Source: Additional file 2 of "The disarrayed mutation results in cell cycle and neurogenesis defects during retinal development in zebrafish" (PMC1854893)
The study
The authors compare wild-type and disarrayed zebrafish embryos, examining the cell cycle, nuclear movement and the production of neurons in the developing retina.

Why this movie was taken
It is the wild-type movie, made for comparison with a mutant one. A living, anaesthetised embryo was imaged by confocal microscopy at 28.5°C, with PTU to block pigment. Injected plasmid DNA encoding histone2B-GFP labels only a subset of nuclei (white/grey). The authors pseudo-coloured the monitored nuclei green, so green is not a second marker. Frames are selected, compressed z-planes; stacks had 2 µm steps and were taken every 12 min. Playback is 6 frames per second. The printed clock is developmental time (hours:minutes), from 26:48 to 38:48. In the first frame, red dashed lines outline the apical and basal surfaces and the lens is labelled; authors' text may appear in other frames. Single panel; no scale bar stated.

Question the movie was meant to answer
How do the monitored retinal progenitor nuclei behave over time, in position between the apical and basal surfaces and in number?

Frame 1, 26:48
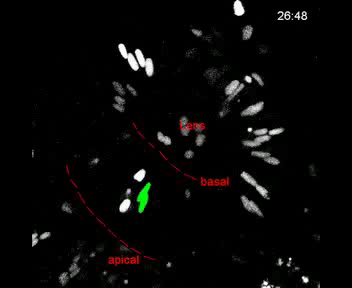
The retina at this age is a pseudostratified neuroepithelium: each progenitor is a thin cell that normally spans from the apical surface, beside the pigmented epithelium, to the basal surface facing the lens, while nuclei sit at many depths. In such epithelia, nuclei travel as the cell cycle proceeds. They move to the apical surface for mitosis, and the daughters' nuclei then move back toward the basal side, driven by actomyosin and microtubule motors to degrees that vary between tissues. This lets many dividing cells share a narrow apical surface. From other work, the first zebrafish retinal neurons are born at around 28 hours, so the recording should span the start of neurogenesis. Histone2B-GFP marks chromatin in scattered cells, so individual nuclei can be followed through movement and division.

At 26:48 the monitored nucleus lies roughly midway between the two surfaces, elongated along the apicobasal axis with a tapered basal end. That shape and position indicate interphase, though not which phase; its irregular outline could reflect squeezing between unlabelled neighbours or an overlapping second nucleus. Other labelled retinal nuclei form slender, radially aligned profiles around the lens, as expected of a tightly packed epithelium. Direction of travel cannot be judged yet; the test is whether this nucleus reaches the apical surface and divides there.

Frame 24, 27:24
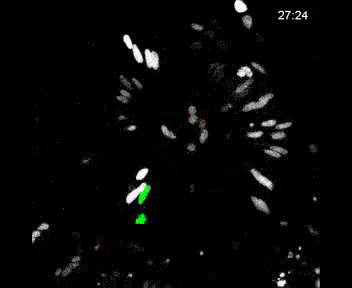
Two monitored nuclei now occupy different depths, and the more apical one has probably begun the directed run toward the apical surface that precedes mitosis. At 27:00 they still formed one irregular profile; by 27:12 a constriction marked two end-to-end nuclei, and by 27:24 a clear gap separated them. The basal member stayed elongated near mid-depth while its partner shifted apically and became more compact, with most of the separation in the last 12 minutes.

This favours the earlier suggestion of two overlapping nuclei over a division: no rounded, condensed mitotic figure appeared, and the separation began well short of the apical surface. In zebrafish retina, fast apical movement is typical of G2 and depends on actomyosin, whereas other interphase nuclei drift more slowly. G2 remains a guess, since H2B-GFP does not report phase here and image compression makes the apical nucleus's shape unreliable. Reaching the apical surface and dividing would support it.

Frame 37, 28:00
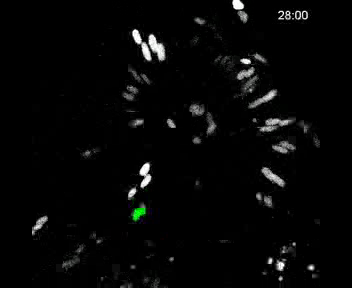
The more apical monitored progenitor enters mitosis at the apical side of the retina, which supports the earlier guess that its apical run was a G2 movement. At 27:36 its chromatin looks compact and mottled, beside the authors' "division" label, though the mitotic stage and the plane of division cannot be read.

The second monitored nucleus, still elongated at 27:24, now moves apically too, closing most of the gap by 27:36. Its labelled neighbours do not share this shift, so the nucleus itself is probably moving, perhaps in its own G2. From 27:48 the monitored chromatin forms one irregular apical cluster, probably the new daughters plus this second nucleus; overlap in the projection prevents a count.

Across the retina, an unmonitored nucleus shortens, rounds up by 27:48 and is replaced by two small bodies at 28:00, suggesting another division, though overlap is possible. Most other nuclei stay slender and radial, consistent with progenitors cycling out of step.

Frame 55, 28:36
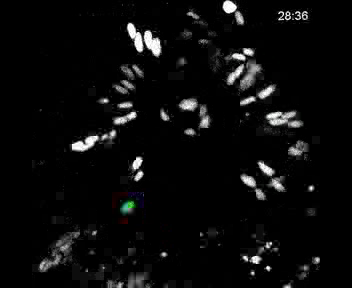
A second monitored progenitor now divides at the apical side, so its late apical run was probably G2 migration, as guessed earlier. The authors' "division" label returns at 28:24, about 48 minutes after the first. The new daughters are unlikely to have divided again, since zebrafish retinal cell cycles at this age last about 4 to 11 hours [PMC2791877], so the second nucleus is the best candidate. The two progenitors were neighbours and may be sisters slightly out of step, but their common origin was not recorded.

The monitored chromatin stays apical throughout, spreading along the surface at 28:24. Two divisions should yield four nuclei, but the small patch at 28:36 cannot be counted because overlap and compression blur it. No daughter has clearly started back basally.

Across the retina, the two small bodies seen at 28:00 are probably daughters resuming interphase shape: they lengthen into one lobed radial file by 28:24 and resolve into two end-to-end nuclei by 28:36. The long profile beside them also separates into two, with no mitotic figure of its own, probably by nuclei sliding apart. All nuclei, including those of the lens, brighten at 28:36 as the field shifts, so an imaging change explains that step; the bright group appearing nearby probably entered the projection rather than being new cells.

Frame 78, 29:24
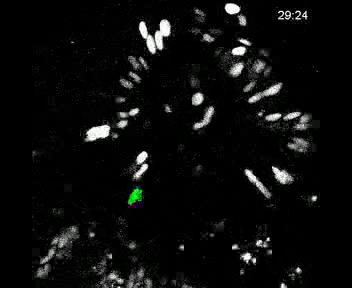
The monitored daughters stay together, and their nuclei probably begin a slow return toward the basal side. Between 28:36 and 29:12 their gap to the more basal labelled neighbours narrows, beyond the drift shared by the tissue, but changes little afterwards. This could be active transport or passive displacement as other nuclei move apically. They form one lobed cluster, so four nuclei still cannot be counted, and no further division is labelled.

Another progenitor shows the contrasting fast movement. Within a bright group farther round the retina, a nucleus starts basal to its neighbour, draws level by 28:48–29:12, then moves clearly apical of it and looks rounder by 29:24. The neighbour keeps its place in the group, so this is nuclear migration rather than tissue drift; G2 is likely, and apical mitosis would support it.

On the opposite side of the lens, an apical nucleus resolves into two small bodies at 28:48–29:00, probably a division, before overlap merges the signal.

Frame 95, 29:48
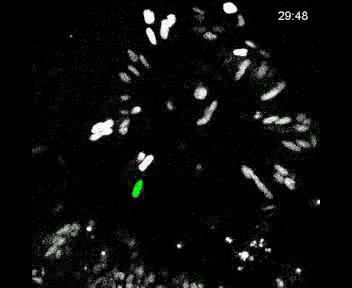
The monitored daughters are now in interphase shape and continue the slow basal return suggested earlier. By 29:36 their lobed cluster becomes a smooth, radially elongated profile as its basal edge advances, and by 29:48 it shortens as the apical edge follows. The net basal shift only modestly exceeds tissue drift. One slim profile cannot show four separate nuclei, so daughters probably overlap or lie outside the selected planes; it is not evidence of loss.

The gap to the neighbouring labelled nuclei reopens because those nuclei move: once end to end, they lie side by side by 29:48, the more apical one having slid basally. Such exchanges fit crowded interphase nuclei being displaced passively, though active transport is possible.

In the bright group farther round the retina, the earlier migrant has probably divided, which supports the G2 reading: the single rounded apical nucleus of 29:24 gives way at 29:36 to two lobes side by side, so the group shows five bodies where there were four. They partly overlap their neighbour by 29:48, so the division is likely rather than certain. Another nucleus there moves apically away from its partner between 29:36 and 29:48 and becomes rounder, probably in G2 approaching mitosis.

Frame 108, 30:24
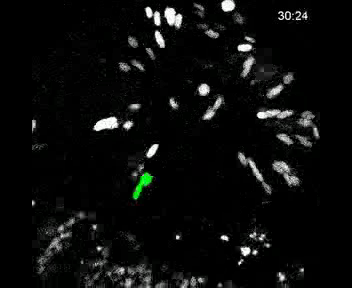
The monitored daughters are spreading along the apicobasal axis: by 30:12 a broader basal lobe emerges from the slim profile, and by 30:24 it is a rounded body leading a narrow apical tail. Measured against the drifting tissue, most of the lengthening is at the apical end, which slides apically by about a third of a nuclear length since 29:48, while the basal front advances only slightly. At least one nucleus therefore stays behind or slips back apically rather than all returning basally together, through displacement among crowded neighbours or active transport. This supports the earlier view that several nuclei overlapped, but the profile still cannot be counted, and nothing indicates a new division, which would be expected at the apical surface.

In the bright group farther round the retina, the nucleus that had moved apically and rounded up has now probably divided. It remains single at 30:00, then gives way by 30:12 to two small, separated bodies beside each other along the apical side, and two elongated nuclei at 30:24. This supports the earlier G2 reading. Such a side-by-side arrangement suggests both daughters initially keep apical positions, but says nothing about their fates.

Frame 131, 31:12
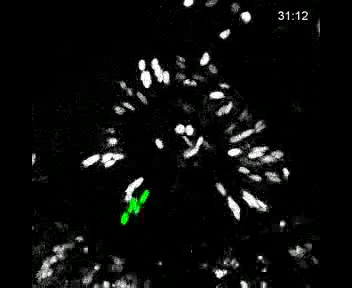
The monitored nuclei are dispersing along the apicobasal axis, and their count now fits the two recorded divisions. By 30:36 the leading lobe has drawn out into a narrow basal point, and at 30:48 it is a separate, slender nucleus basal to the rest. By 31:12 the remainder resolves into two overlapping mid-level nuclei and a trailing apical one. These four probable daughters support the earlier idea of overlap rather than loss. Some of the separation could come from the reset at 30:48, when the field is shown at about 87% of its earlier scale, brighter and probably through other planes, so distances and sizes cannot be compared directly across that step.

The daughters evidently return at unequal rates. Crowding, active transport or different division times could explain this. Depth alone does not show which will keep cycling or become neurons, and their sister pairings remain unknown.

On the same side of the retina, a broad bright profile separates into an apical nucleus and several more basal ones, probably interphase nuclei sliding apart, as no mitotic figure is evident.

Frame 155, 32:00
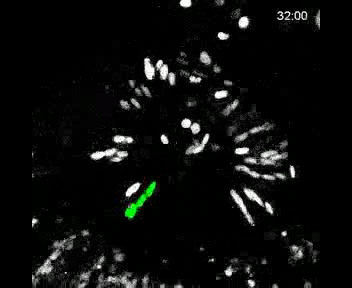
The monitored daughters rearrange into a radial column spanning much of the retinal depth, apparently by interphase nuclei slipping past one another. At 31:24 the mid-level pair has parted, so that four nuclei stand out, one approaching the leading basal nucleus and another staying with the apical one. The gaps close by 31:36, and by 31:48–32:00 the nuclei lie end to end. The whole column drifts with the tissue, so the basal tip gains only about a quarter of a nuclear length of depth. Its broad apical end probably holds two nuclei, which keeps four daughters likely, although an unmonitored neighbour that disappears beside the column by 31:48 may overlap it. No new division is evident, as expected only about three to four hours after the last ones.

Across the retina, a broad profile likewise resolves into two nuclei by 31:24, then joins its basal neighbour in a slender file without a mitotic figure. This supports displacement among crowded nuclei, though active transport remains possible.

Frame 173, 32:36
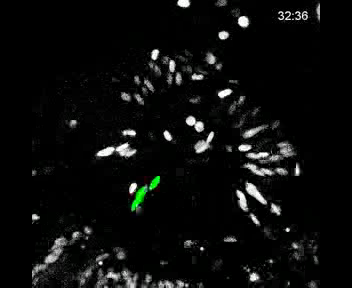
The monitored column breaks up again, as its interphase nuclei move relative to one another rather than marching basally in step. By 32:24 the leading basal nucleus stands clear, having moved little beyond tissue drift. The nuclei behind it draw into one tapered body whose apical end shifts slightly basally. Three or more nuclei may overlap there, so four daughters remain plausible but cannot be counted. Crowding could produce this shuffling, though active transport is not excluded, and no monitored nucleus enters mitosis.

In the bright group farther round the retina, a progenitor probably enters mitosis. Its elongated nucleus shifts apically by 32:12, then becomes a compact, round body at the apical side by 32:24, leaving dimmer neighbours behind. This again fits G2 migration before apical division. By 32:36 it is oval, perhaps a metaphase plate seen edge-on, but no daughters are visible yet.

Across the retina, a long radial profile separates into two nuclei without a mitotic figure, another instance of nuclei sliding apart.

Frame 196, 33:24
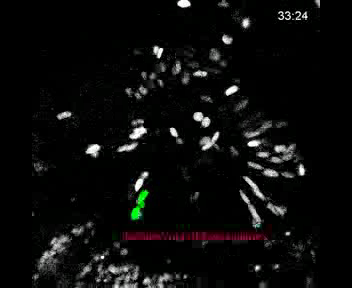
The monitored nuclei reverse their overall direction and now move apically, probably because some are entering G2 before another division. At 32:48 three bodies can be told apart: one breaks away apically, while another lies against the leading basal nucleus. By 33:00 the basal pair has drawn together and begun to shift apically; at 33:12 the group forms one profile, and at 33:24 a lobed column with a broad apical end. The labelled neighbour drifts slightly the other way, with the tissue, so this is nuclear movement. The authors' label at 33:24 reads "division (out of focus plane)", so a second round has begun even though no mitotic figure can be seen in the projection. Nearly six hours have passed since the first division, within the 4 to 11 hours reported for zebrafish retinal progenitors [PMC2791877]. Overlap and chromatin outside the selected planes still prevent a count of four.

Farther round the retina, the oval mitotic candidate gives way by 32:48 to two bodies side by side, which stay paired near the apical surface. This supports the suggested metaphase and division.

In the bright group nearer the monitored cells, the outermost nucleus separates apically and becomes broader, perhaps also approaching mitosis.

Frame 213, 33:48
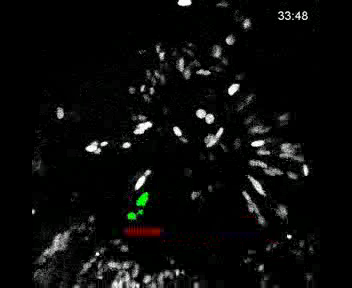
The second round of division continues among the monitored progenitors, supporting the idea that their apical return was G2 migration. By 33:36 a rounded apical nucleus has parted from an oval, more basal body. At 33:48 two small, separate bodies replace that apical nucleus, probably new daughters; the authors' label beside them is blurred but has the length of the word "division". The oval nucleus keeps its depth and shows no sign of mitosis. Overlap and chromatin outside the projection still prevent a count, and the division plane cannot be read. With roughly five to six hours since the first two divisions, at least some of their daughters have probably completed a full cycle and stayed proliferative.

In the neighbouring bright group, the outermost profile becomes lobed and a small body appears on its basal side. This could be a division, or a nucleus arriving from the elongated profile that shortens over the same period.

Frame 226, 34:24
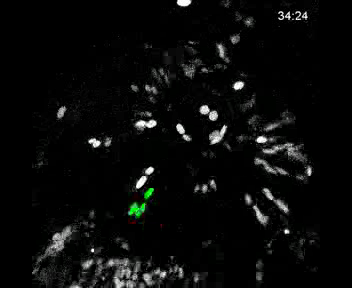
The monitored progenitors are probably completing a staggered second round of division, with one nucleus left basal to the dividing group. The two small apical bodies seen at 33:48 draw toward the oval nucleus by 34:00. At 34:12 that oval profile gives way to a slender basal nucleus and a cluster of small apical bodies, beside a further label that is blurred but has the length of "division", the third of this round. At 34:24 a clear gap separates cluster and basal nucleus. The oval had therefore probably held two overlapping nuclei, one of which moved apically and divided while the other stayed. At least four bodies now resolve, three of them in the cluster, so the count is a lower bound. The basal nucleus could be in interphase of a later cycle, a new daughter, or part of a cell leaving the cycle; position alone cannot decide.

Across the retina, an elongated nucleus shifts apically against the tissue drift and becomes shorter. Just apical to it, two small, paler bodies lie side by side at 34:12, possibly new daughters, before the two profiles join by 34:24.

In the nearby bright group, a rounded apical nucleus at 34:12 is replaced by two touching bodies at 34:24, a probable division.

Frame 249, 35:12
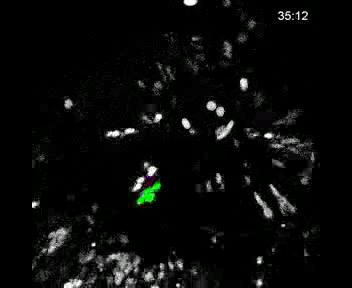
The monitored progenitors divide again near the apical surface, and their nuclei then start back basally. A legible "division" label at 34:36, the fourth of this round, accompanies a small, separate body at the apical edge of the lobed cluster. Which nucleus divided cannot be read. Four labels would suit all four earlier daughters dividing, but the slender basal nucleus was not seen to reach the apical side, so it may itself be a daughter, or two labels may mark one event. At least four bodies are visible, perhaps five; the population is probably growing, but overlap hides the total.

After 34:48 the cluster moves basally faster than the tissue drifts and by 35:12 closes the gap to the slender basal nucleus, which makes no basal progress of its own. This fits early return after mitosis, by active transport or displacement among crowded cells.

The neighbouring labelled nuclei do the opposite: a long profile parts by 35:00, and its apical member slips apically beside the monitored group. This is probably interphase exchange, with no clear mitosis.

In the nearby bright group, the two touching apical bodies become part of a radial file by 34:36, as daughters resuming interphase shape would. Across the retina, a radial profile breaks into four small bodies at 34:36, two of them side by side at its apical end, possibly another division, before overlap merges them by 35:00.

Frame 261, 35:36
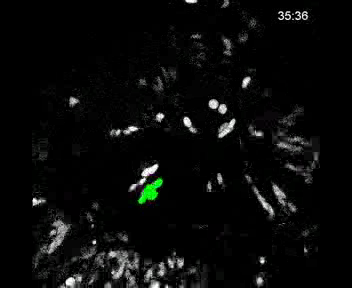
The monitored nuclei pause after their early post-mitotic return, becoming a more compact group with little net movement of their own. From 35:12 to 35:36 the cluster moves basally scarcely farther than the tissue drifts. The clefts between its lobes fill in, while the slender basal tip and the trailing apical lobe remain. The nuclei are probably in interphase, packed among unlabelled neighbours, but overlap again prevents a count. No new division is evident.

Their labelled neighbours keep rearranging. By 35:36 the most apical nucleus has slipped a little farther apically, against the drift, while the basal one becomes a longer, lobed radial profile, perhaps two nuclei end to end. This looks like continued interphase exchange, by crowding or active transport.

Across the retina, a nucleus with a broad apical end becomes long and slender, whereas the forked profile beside it resolves into a basal body and a smaller apical one. With no mitotic figure, nuclei sliding past one another is likelier than division, although changing focus could contribute.

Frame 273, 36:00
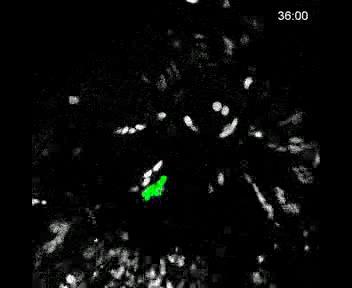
The monitored nuclei remain in a post-mitotic, largely interphase arrangement and make little net progress basally. The basal tip advances slightly, by little more than the tissue drift. The trailing apical lobe draws into the group, leaving a blunter apical end by 36:00 and no separate apical body. The cells therefore seem to be repacking rather than migrating in step. Overlap still prevents a count, and no new division is evident.

Their labelled neighbours make the clearer move. The lobed profile separates by 36:00 into a slender basal nucleus and a shorter one behind it, in file with a third, while the most apical nucleus dims. This supports the earlier suggestion of two overlapping nuclei, with no mitotic figure to indicate division.

In the nearby bright group, the basal nucleus advances beyond the drift, and the radial file resolves into about four bodies. Interphase nuclei spacing out among crowded neighbours could explain both cases, though active basal transport remains possible and changing focus may contribute.

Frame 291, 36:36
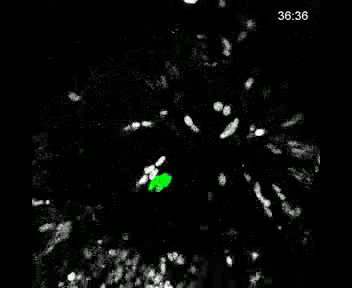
The monitored nuclei resume a modest basal shift, with the trailing nuclei closing up on the leaders. Until 36:24 the group mostly reshapes, its narrow basal tip broadening. By 36:36 its apical edge has pulled basally and the column is a compact oval, having moved somewhat farther than the basal nucleus of the neighbouring file. Packing among crowded interphase nuclei or active transport would fit. The oval cannot be counted, and no new division is evident.

The neighbouring file is reshuffled too. Its third nucleus broadens at 36:12 and resolves at 36:24 into two parallel nuclei; by 36:36 one has slid basally alongside the second, forming a side-by-side pair, and the other trails just apical to them. Two overlapping nuclei sliding apart is the likelier reading, because no rounded figure appeared and the split lies away from the apical surface, although a division between frames cannot be excluded. The dim apical nucleus seen at 36:00 stays faint and apical.

Across the retina, the long radial profile resolves into several nuclei in file, and the profile beside it also breaks up. With no mitotic figure, spacing out of overlapping nuclei is likelier than division.

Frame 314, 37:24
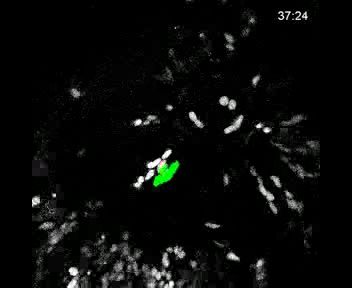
The monitored nuclei resume spreading along the apicobasal axis, as interphase nuclei again slip past one another. The group is still a compact oval at 36:48, but its basal end advances by 37:00 and it becomes a slender column by 37:24. The basal tip moves farther than the tissue drifts, while the apical end merely keeps pace with it. Crowding or active basal transport could explain this. A paler side lobe at 37:24 lies where a neighbouring nucleus had been, so colour bleed or relabelling is as likely as a newly resolved daughter. No new division is evident, and overlap still prevents a count.

In the neighbouring file, a faint apical tail resolves into two small bodies that become distinct by 37:12–37:24 and lie farther apically, against the drift. Without a clear preceding mitotic figure, these could be new daughters or interphase nuclei entering focus.

Within the lens, two rounded, touching nuclei drift together without changing shape or spacing. They sit outside the retinal epithelium and have kept this arrangement for hours, so they are not a mitosis in progress; they contrast with the constant reshuffling of retinal nuclei.

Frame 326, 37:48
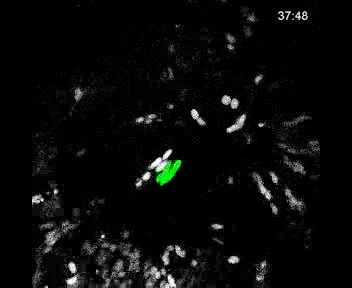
The monitored nuclei pack side by side again as the trailing end of the group catches up with its leaders. From 37:24 to 37:48 the column's apical end moves basally slightly beyond the tissue drift, while its basal tip only keeps pace, so the group shortens and broadens. A cleft now opens from the basal side, resolving at least two parallel, elongated nuclei. That is a lower bound on the count. Their smooth, elongated shape fits interphase, and no new division is evident. Displacement by crowded neighbours or active basal transport would both explain the catch-up.

The pale side lobe at 37:24 now looks mostly like an unmonitored neighbour beside the group, which favours colour bleed for that part.

In the neighbouring file, the third nucleus slides apically against the drift by 37:36, closing on the two small bodies, which merge into one profile by 37:48. They still could be daughters, but overlap prevents a decision.

Within the lens, the rounded pair remains unchanged, whereas across it in the retina one of two small bodies close to the basal surface fades by 37:36, probably leaving the selected planes.

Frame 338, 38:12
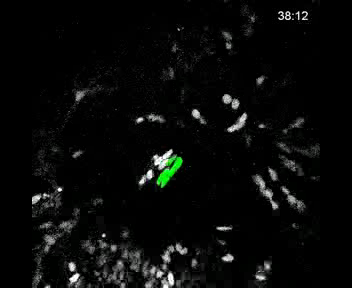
The monitored nuclei stretch out along the apicobasal axis again, with no new division evident. At 38:00 the group's apical end extends slightly apically. By 38:12 it forms a long radial column with a forked apical end, while a slimmer nucleus stays beside its basal half across the cleft seen earlier. That suggests at least three nuclei, still only a lower bound. Their slender shapes fit interphase, so they are probably slipping past one another in a crowded epithelium; compression clips the outlines before 38:12, so small gains in depth are unreliable.

In the neighbouring file, the two most apical bodies are now the third nucleus and the merged profile behind it. Both become more elongated by 38:12 but keep their spacing and barely move beyond the drift, as interphase nuclei would. Whether the merged profile holds two daughters cannot be decided.

Farther round the lens, an oval nucleus at the level of the apical outline, lying across the radial axis for more than an hour, becomes a thin bar by 38:00. It has stayed there far longer than a metaphase plate would, without chromatin separating. A flattened cell at or just outside the apical surface, perhaps in the pigmented epithelium, is therefore likelier than a dividing progenitor.

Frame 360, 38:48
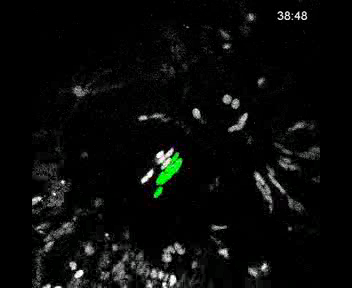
One monitored nucleus now leaves the group toward the apical surface. The column's apical end tapers and lengthens through 38:24–38:36, and by 38:48 a small oval nucleus lies clear of it, close to the depth reached during the second round of division, while the neighbouring file does not advance apically. This is probably nuclear migration, perhaps in G2 before a third division about four to five hours after the second round, near the short end of the 4 to 11 hours reported for these progenitors [PMC2791877]. A crowded interphase nucleus sliding free would look similar. No mitotic figure is evident, and the movie ends before it can be tested.

The rest remain elongated, as in interphase, with the slimmer nucleus beside the column. At least three nuclei are resolved; overlap still hides the final number.

In the neighbouring file, the two apical bodies become one slender profile by 38:24, probably by overlapping.

Farther round the lens, the thin bar persists at the apical outline without separating chromatin. It has now lain across the radial axis for about two hours, which again points to a flattened, non-progenitor nucleus.

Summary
The zebrafish retina is a pseudostratified epithelium in which progenitor nuclei move to the apical surface to divide, then spread back through its depth. At 26:48 the monitored nuclei formed one mid-depth profile, which resolved into two by 27:24. One ran apically and divided at about 27:36; the other followed, dividing at about 28:24. Their daughters returned basally slowly and unequally, resolving as four probable nuclei by 31:12–31:24.

Interphase nuclei then repeatedly slipped past one another, probably through crowding, although active transport was not excluded; other work in this tissue finds mainly stochastic, actomyosin-dependent movement [PMC2791877], with crowding favouring basal drift [PMC7538155]. From 32:48 the group moved apically again, probably in G2. A staggered second round followed, marked by labels at 33:24 (out of focus), 33:48, 34:12 and 34:36, the middle two blurred but matching "division" in length, roughly six hours after the first. Basal return followed at 34:48–35:12, then repacking and elongation. At 38:48 one nucleus lay apart on the apical side, perhaps approaching a third division. Unmonitored progenitors cycled out of step, several rounding up apically before probable divisions.

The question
The movie answers the question partly. For position, it clearly shows cyclic movement. In a frame that follows the tissue, the monitored chromatin averages about half of the way from the drawn basal to the apical line at 26:48, over three quarters at 28:00–28:36, about 60% but widely dispersed at 31:12, about 80% at 34:00–34:36, and about 60% at 37:24–38:12. Apical runs are faster and more directed than basal returns. Depths are approximate, because the tissue drifts and the field is reset at 28:36 and again at 30:48, when its scale falls to about 87%.

For number, two nuclei become four probable nuclei by 31:12. Four labels in the second round would predict eight if each marks a different cell, but only four bodies, perhaps five, resolve at 34:24–35:12, and at least three at 38:48. Two rounds of division are supported, but overlap hides the final count. In the mutant movie, recorded from 31:48, one monitored nucleus stays single for most of 12 hours and only one division is reported. Phase and neuronal fate are not reported in either.

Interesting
1. The two monitored progenitors divided 48 minutes apart, and their descendants' four labels spanned about 72 minutes. They may be sisters inheriting similar cycle lengths, while the wider retina is asynchronous. Confidence is moderate for timing, low for kinship. Earlier imaging of sparse clones with a PCNA reporter would test this.

2. At 34:12–34:24 a slender nucleus lay basal to the dividing cluster and was not seen to go apical. If it had not divided, four labels are one more than the remaining cells allow, so it may be a daughter, or two labels may mark one event; it could also have left the cycle. Confidence is low. Full z-stacks with an atoh7 reporter would distinguish these.

3. Two rounded, touching nuclei in the lens kept nearly the same shape and spacing from 30:48 to 38:48, while retinal nuclei reshuffled. They may be quiescent or differentiating lens cells, held in a less mobile tissue. Confidence is high for stability, low for state. A membrane label with lens markers and EdU would test this.

